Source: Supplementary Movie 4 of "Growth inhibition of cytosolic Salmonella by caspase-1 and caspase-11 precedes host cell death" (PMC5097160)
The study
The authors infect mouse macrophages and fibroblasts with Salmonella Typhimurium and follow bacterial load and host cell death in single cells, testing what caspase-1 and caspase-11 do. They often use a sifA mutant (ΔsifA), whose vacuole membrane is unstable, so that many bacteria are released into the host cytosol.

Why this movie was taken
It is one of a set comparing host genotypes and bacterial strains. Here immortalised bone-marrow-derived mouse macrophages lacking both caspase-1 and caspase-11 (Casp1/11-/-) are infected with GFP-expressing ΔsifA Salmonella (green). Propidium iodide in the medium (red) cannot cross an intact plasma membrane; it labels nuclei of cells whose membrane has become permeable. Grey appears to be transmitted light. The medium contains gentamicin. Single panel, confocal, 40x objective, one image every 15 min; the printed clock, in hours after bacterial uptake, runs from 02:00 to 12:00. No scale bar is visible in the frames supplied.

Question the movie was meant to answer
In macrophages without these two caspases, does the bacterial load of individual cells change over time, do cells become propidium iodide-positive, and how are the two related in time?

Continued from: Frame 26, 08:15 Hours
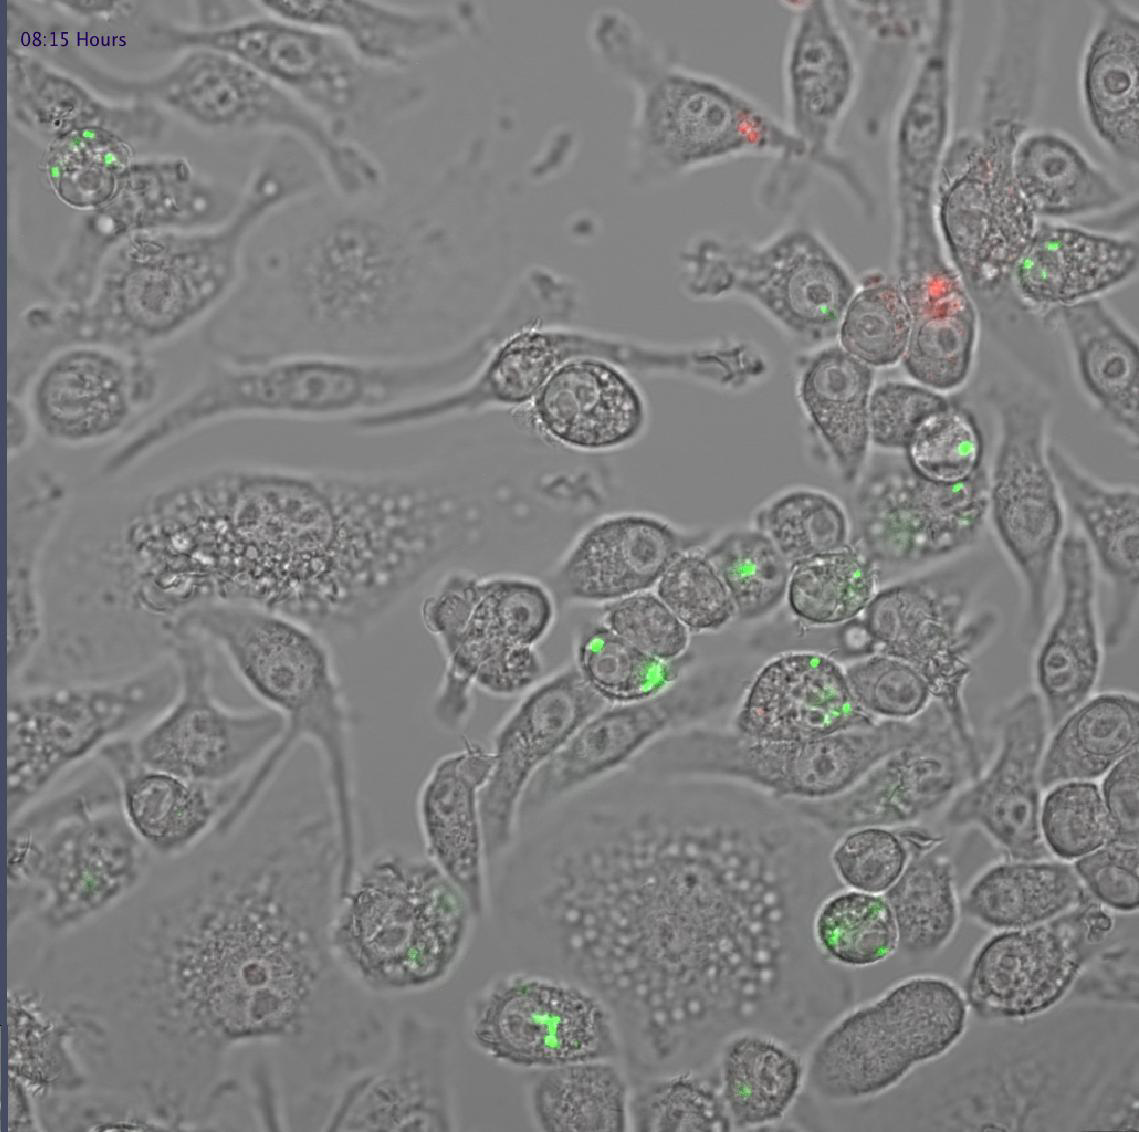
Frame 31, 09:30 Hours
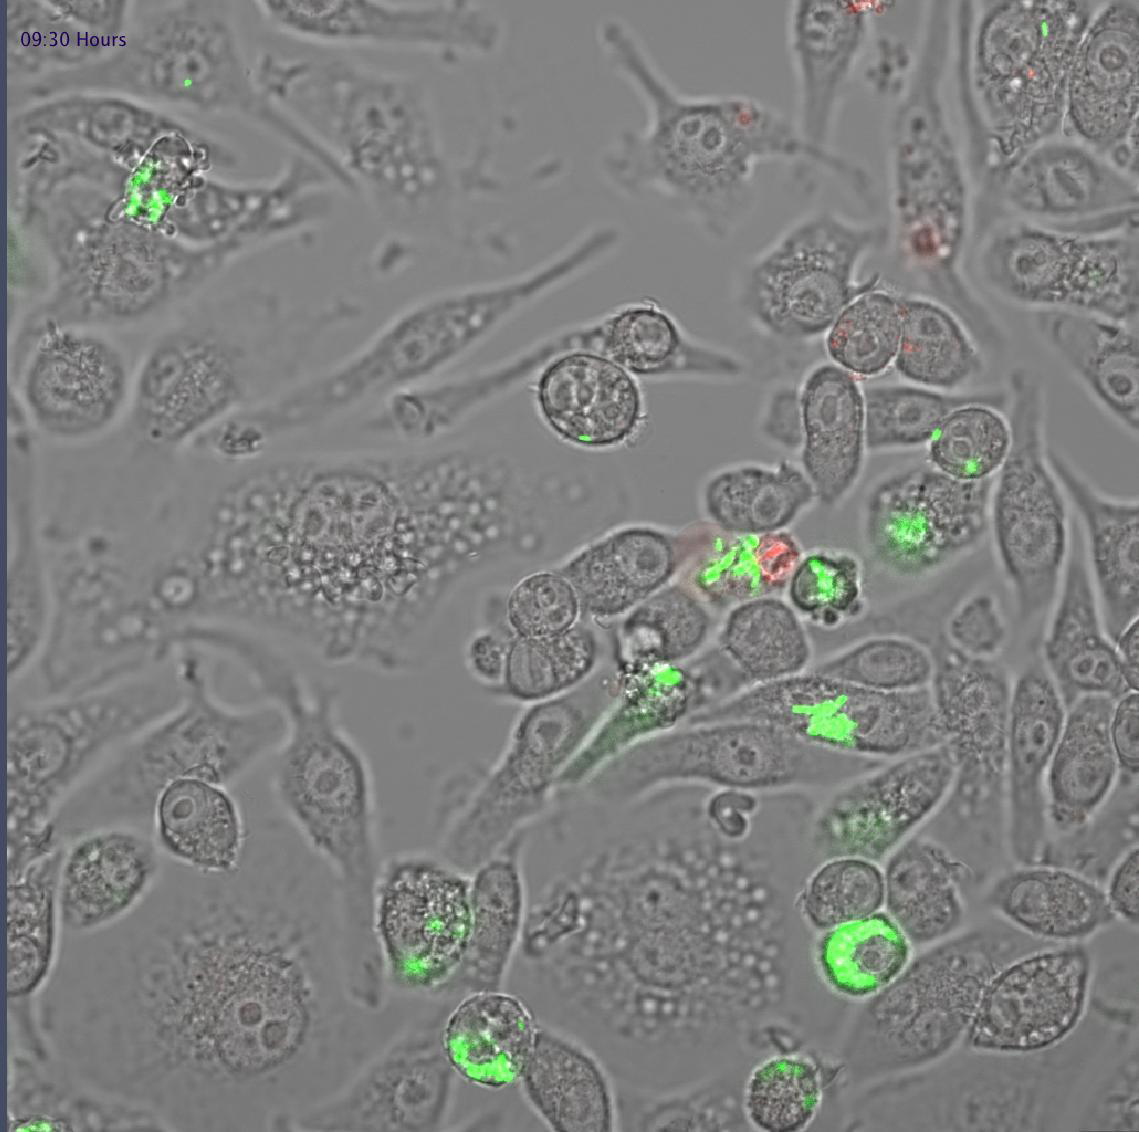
Bacteria are now clearly multiplying in several macrophages, and host death follows. The GFP-bright area of the field rises about fivefold from 08:15. The round host near the lower edge goes from scattered foci to a GFP crescent packed around its nucleus by 09:00, which enlarges by about half again by 09:30, so focus alone no longer explains the signal. This fits replication in the cytosol, though GFP cannot prove the compartment. Its nucleus still excludes propidium iodide. The vacuolated host in the central cluster also gathers its foci into one large clump while intact, and becomes spindle-shaped.

A neighbouring host in that cluster brightens from 09:00, then by 09:30 loses its outline, leaving spread GFP beside a compact, propidium iodide-positive nucleus. This is the first convincing lysis of a heavily loaded cell here: load rose first, then the membrane failed within one interval. The adjacent loaded host shrinks and blebs without labelling, resembling apoptosis. The mid-field host and an outlying host away from the clusters also turn granular, probably dying with nuclei unlabelled. Other work implicates caspase-8 in such slower, apoptosis-like backup death [PMC5830643]; this movie cannot identify the route.

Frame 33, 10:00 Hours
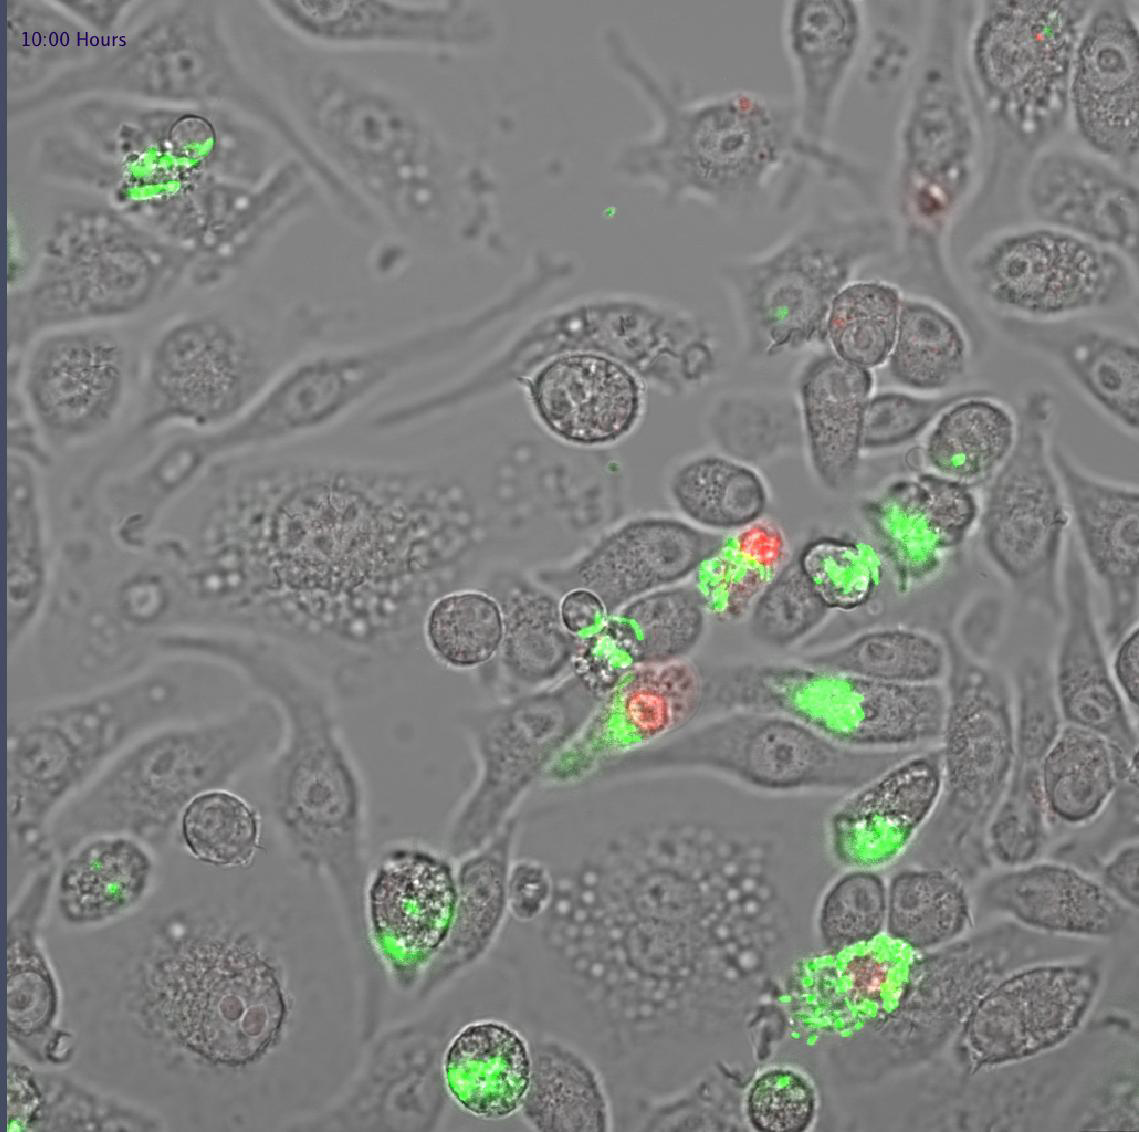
Heavily loaded macrophages are now losing membrane integrity one after another. The round host near the lower edge fills further with bacteria by 09:45, still sealed around a clear nucleus. By 10:00 its outline has collapsed, bacteria are strewn over its remains and its nucleus takes up propidium iodide, the clearest sequence yet of load first, then lysis within one interval. Its two touching neighbours stay intact, so death is local to the infected host.

An elongated cell beside the granular mid-field host also labels, with propidium iodide bright in its nucleus and faint in its cytoplasm. It carried blurred GFP beforehand, but its earlier load is hard to judge.

Load does not fix the moment of death: a spindle-shaped host's clump enlarges at each time point while its nucleus stays clear. The blebbing host smooths and swells, and the mid-field and outlying granular hosts carry balloon-like blebs; all three remain unlabelled. This suggests collapse before permeabilisation, unlike the abrupt lysis near the lower edge.

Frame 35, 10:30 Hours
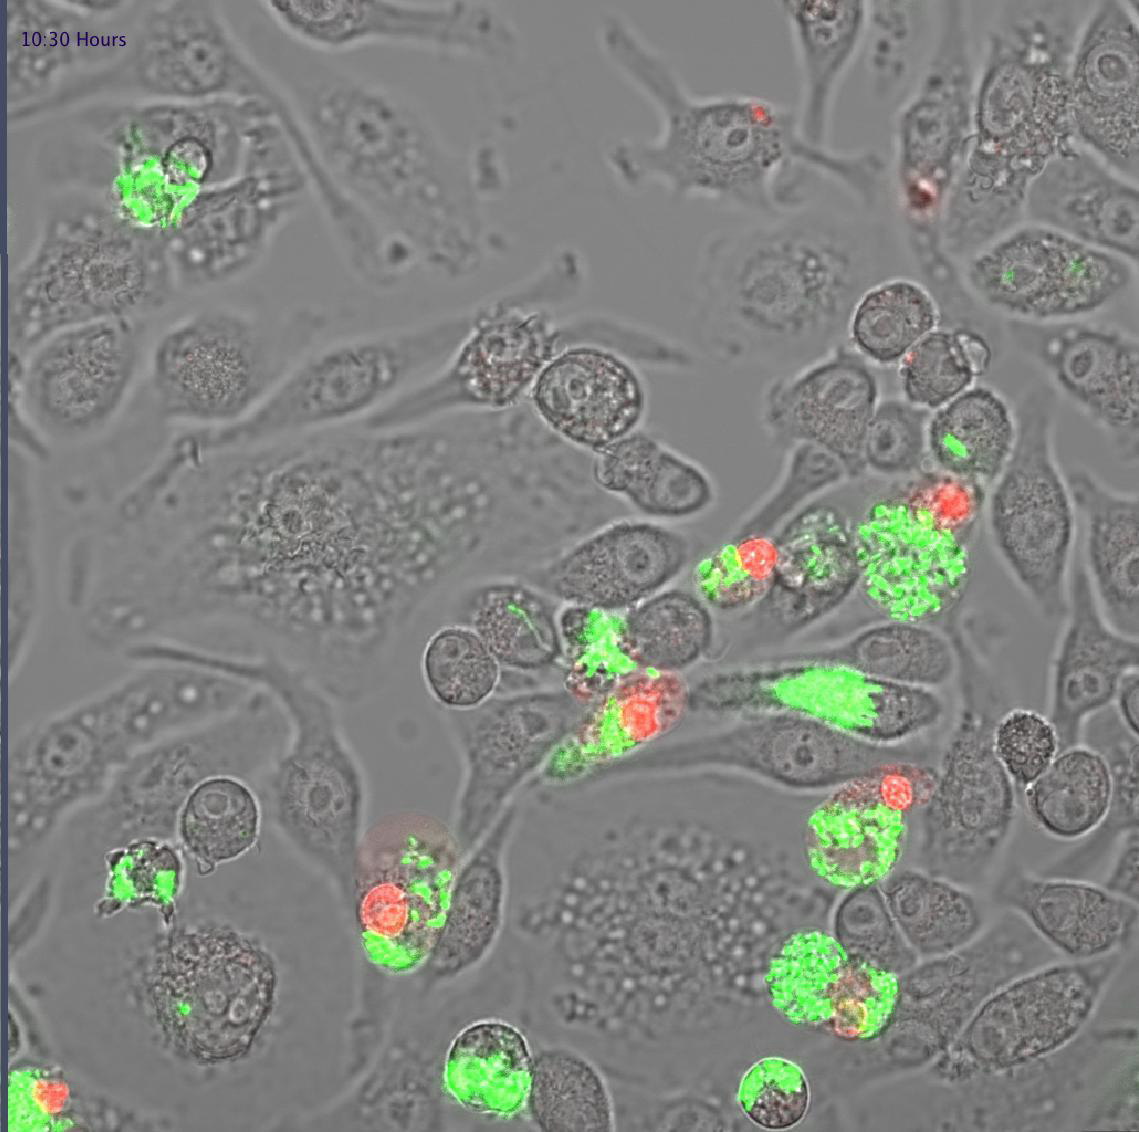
Lysis is accelerating among the most heavily loaded macrophages: four more hosts take up propidium iodide in half an hour. The host in the group of round cells labels by 10:15. By 10:30 so do the polarised host above the lower lysed cell, the granular host beside a spindle-shaped neighbour, and one at the field's corner. The polarised host was still sealed at 10:15, with dense bacteria at one end and a clear nucleus, so permeabilisation again occurs within one interval after load has built up.

As hosts lyse, tightly packed bacteria separate into individual rods within rounded bags, probably as cytoplasm loosens and the membrane balloons. The lower lysed cell's bacteria, strewn at 10:00, now also lie in rounded bags. Gentamicin can probably now reach these bacteria; persistent GFP does not prove survival.

The spindle-shaped host and two round lower hosts fill further yet exclude propidium iodide, so no single load triggers death. A small infected macrophage shrinks and blebs unlabelled, while visibly uninfected neighbours stay intact.

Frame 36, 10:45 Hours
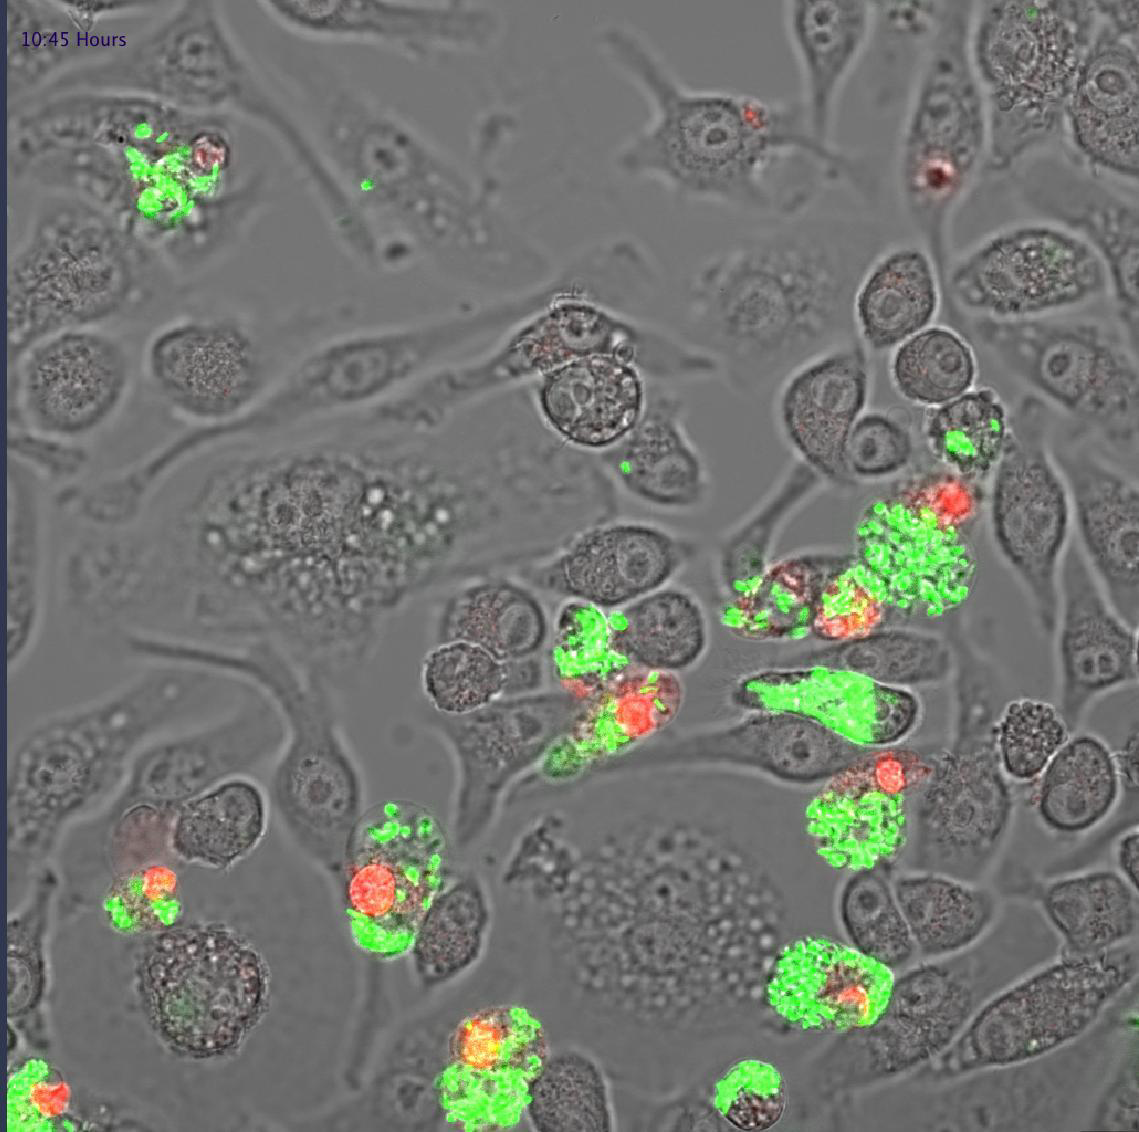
The heavily loaded macrophages keep dying, by both patterns seen so far. The larger of the two round lower hosts, packed but sealed at 10:30, now has a strongly propidium iodide-positive nucleus, and its bacteria have loosened into separate rods: abrupt lysis after load built up. The small infected macrophage takes the other route. Having shrunk and blebbed unlabelled, it now shows a compact labelled nucleus beside a faintly stained balloon, consistent with collapse preceding membrane failure. The outlying granular host also begins to label weakly.

In the central cluster, the first host to lyse and its neighbour that blebbed at 09:30 now both carry propidium iodide, so the blebbing host has begun to permeabilise more than an hour after it collapsed, although movement obscures which body is which. The granular mid-field host still shows no bright nucleus, only faint label at its margin beside the lysed elongated cell.

The spindle-shaped host shortens as bacteria occupy more of it, yet remains unlabelled, as does the other round lower host. A host in the group of round cells turns granular while its GFP increases, perhaps starting to collapse. One macrophage without visible GFP also blebs extensively; if apoptotic, its death need not reflect high load.

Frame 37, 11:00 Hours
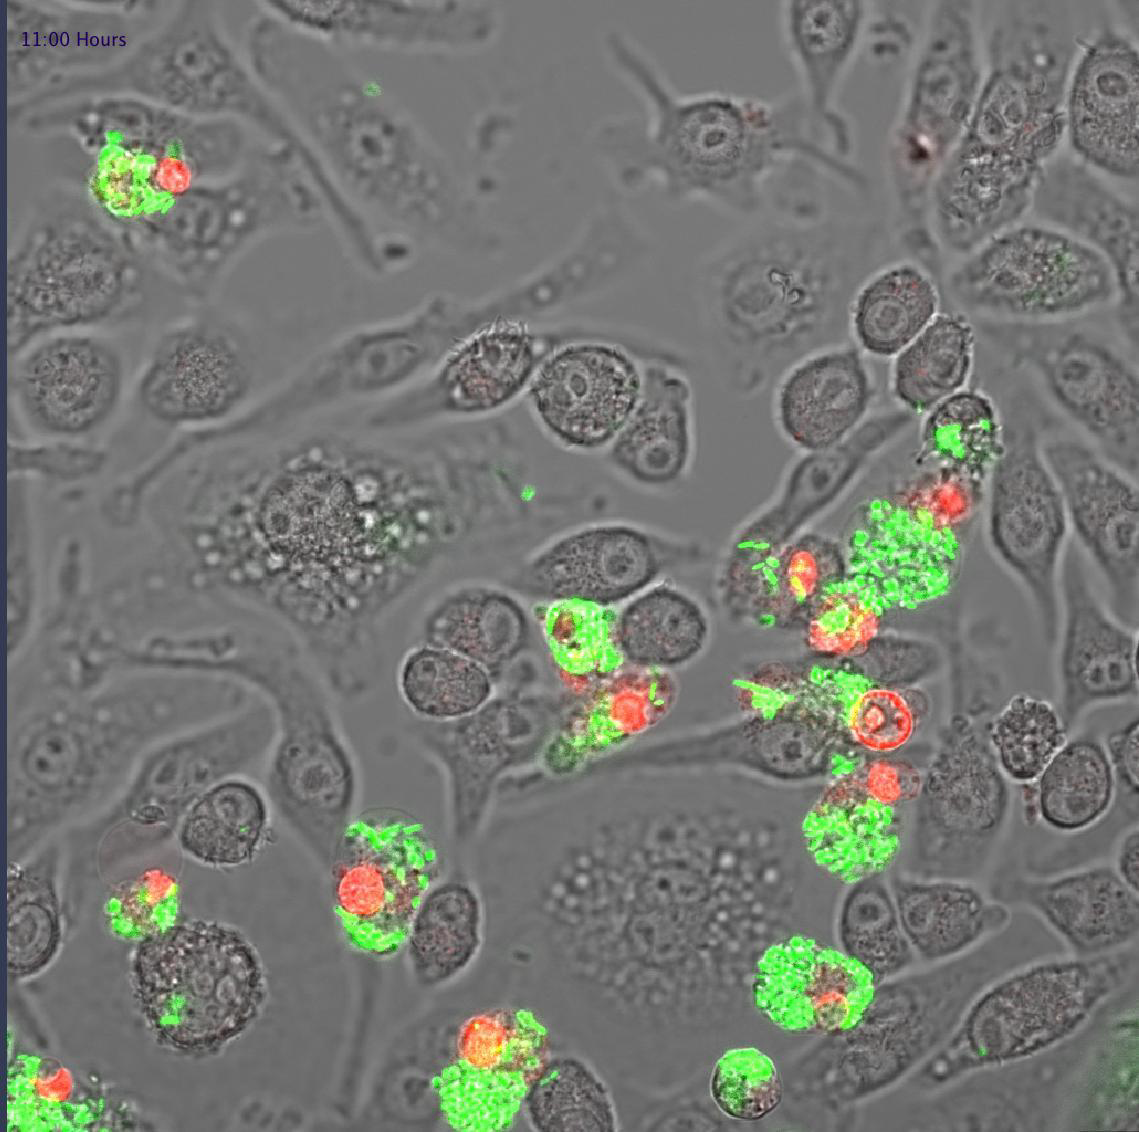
The spindle-shaped host finally lyses, extending the pattern of load first and then abrupt membrane failure. At 10:45 it was packed with bacteria beside a clear, unlabelled nucleus; now its outline has broken up, its bacteria have loosened into separate groups, some out of focus, and its nucleus is round and strongly propidium iodide-positive. The dye marks a rim and a central spot, probably peripheral chromatin and an RNA-rich nucleolus. Less GFP in this plane probably reflects dispersal rather than killing.

The slower route advances too. The outlying granular host's weak label becomes a bright, compact nucleus. The host above the spindle-shaped cell that blebbed at 09:30, only faintly labelled before, now has a distinct labelled nucleus and loosely scattered rods. The granular mid-field host is ringed with bacteria, its interior at most weakly labelled.

The remaining round lower host and the granular host among the round cells still lack clear nuclear label. The extensively blebbing macrophage without visible GFP also stays sealed. A large spread macrophage beside the small lysed host, with only faint GFP since 10:15, gains a clump, perhaps growth or focus.

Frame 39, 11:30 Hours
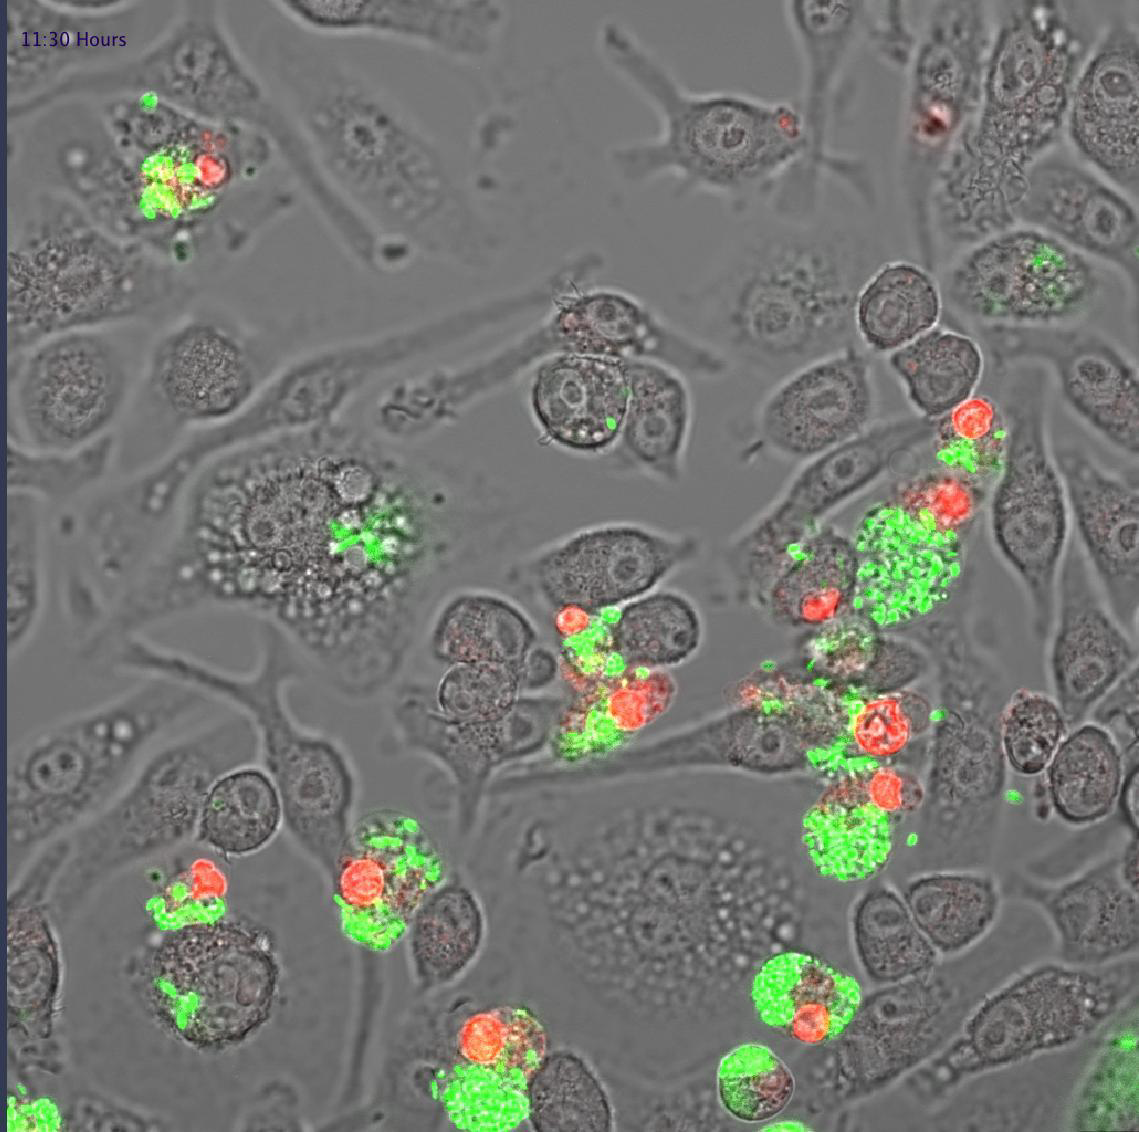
Two more loaded macrophages lose their membrane barrier. The mid-field host, granular and blebbed since about 09:30 and ringed with bacteria at 11:00, by 11:15 has shrunk to a GFP remnant beside a compact, bright propidium iodide-positive nucleus. Its membrane thus failed about an hour and a half after it began to collapse, the slow route again. The granular host among the round cells labels in the same interval, so granularity preceded its permeabilisation too. Neither spreads death to its touching neighbours.

Bacteria probably still multiply in surviving hosts. A large vacuolated macrophage's GFP strengthens at each time point into a cluster of rods among its vacuoles, around an intact nucleus; focus may contribute. The remaining round lower host stays densely loaded without clear nuclear label, again showing no fixed lethal load.

The blebbing macrophage without visible GFP contracts and smooths, still without distinct nuclear label, so its fate is unresolved. Individual GFP rods now lie outside the lysed cells, probably released bacteria exposed to gentamicin. The outlying corpse overlies a vacuolated macrophage, with new propidium iodide fragments nearby, consistent with fragmentation or efferocytosis.

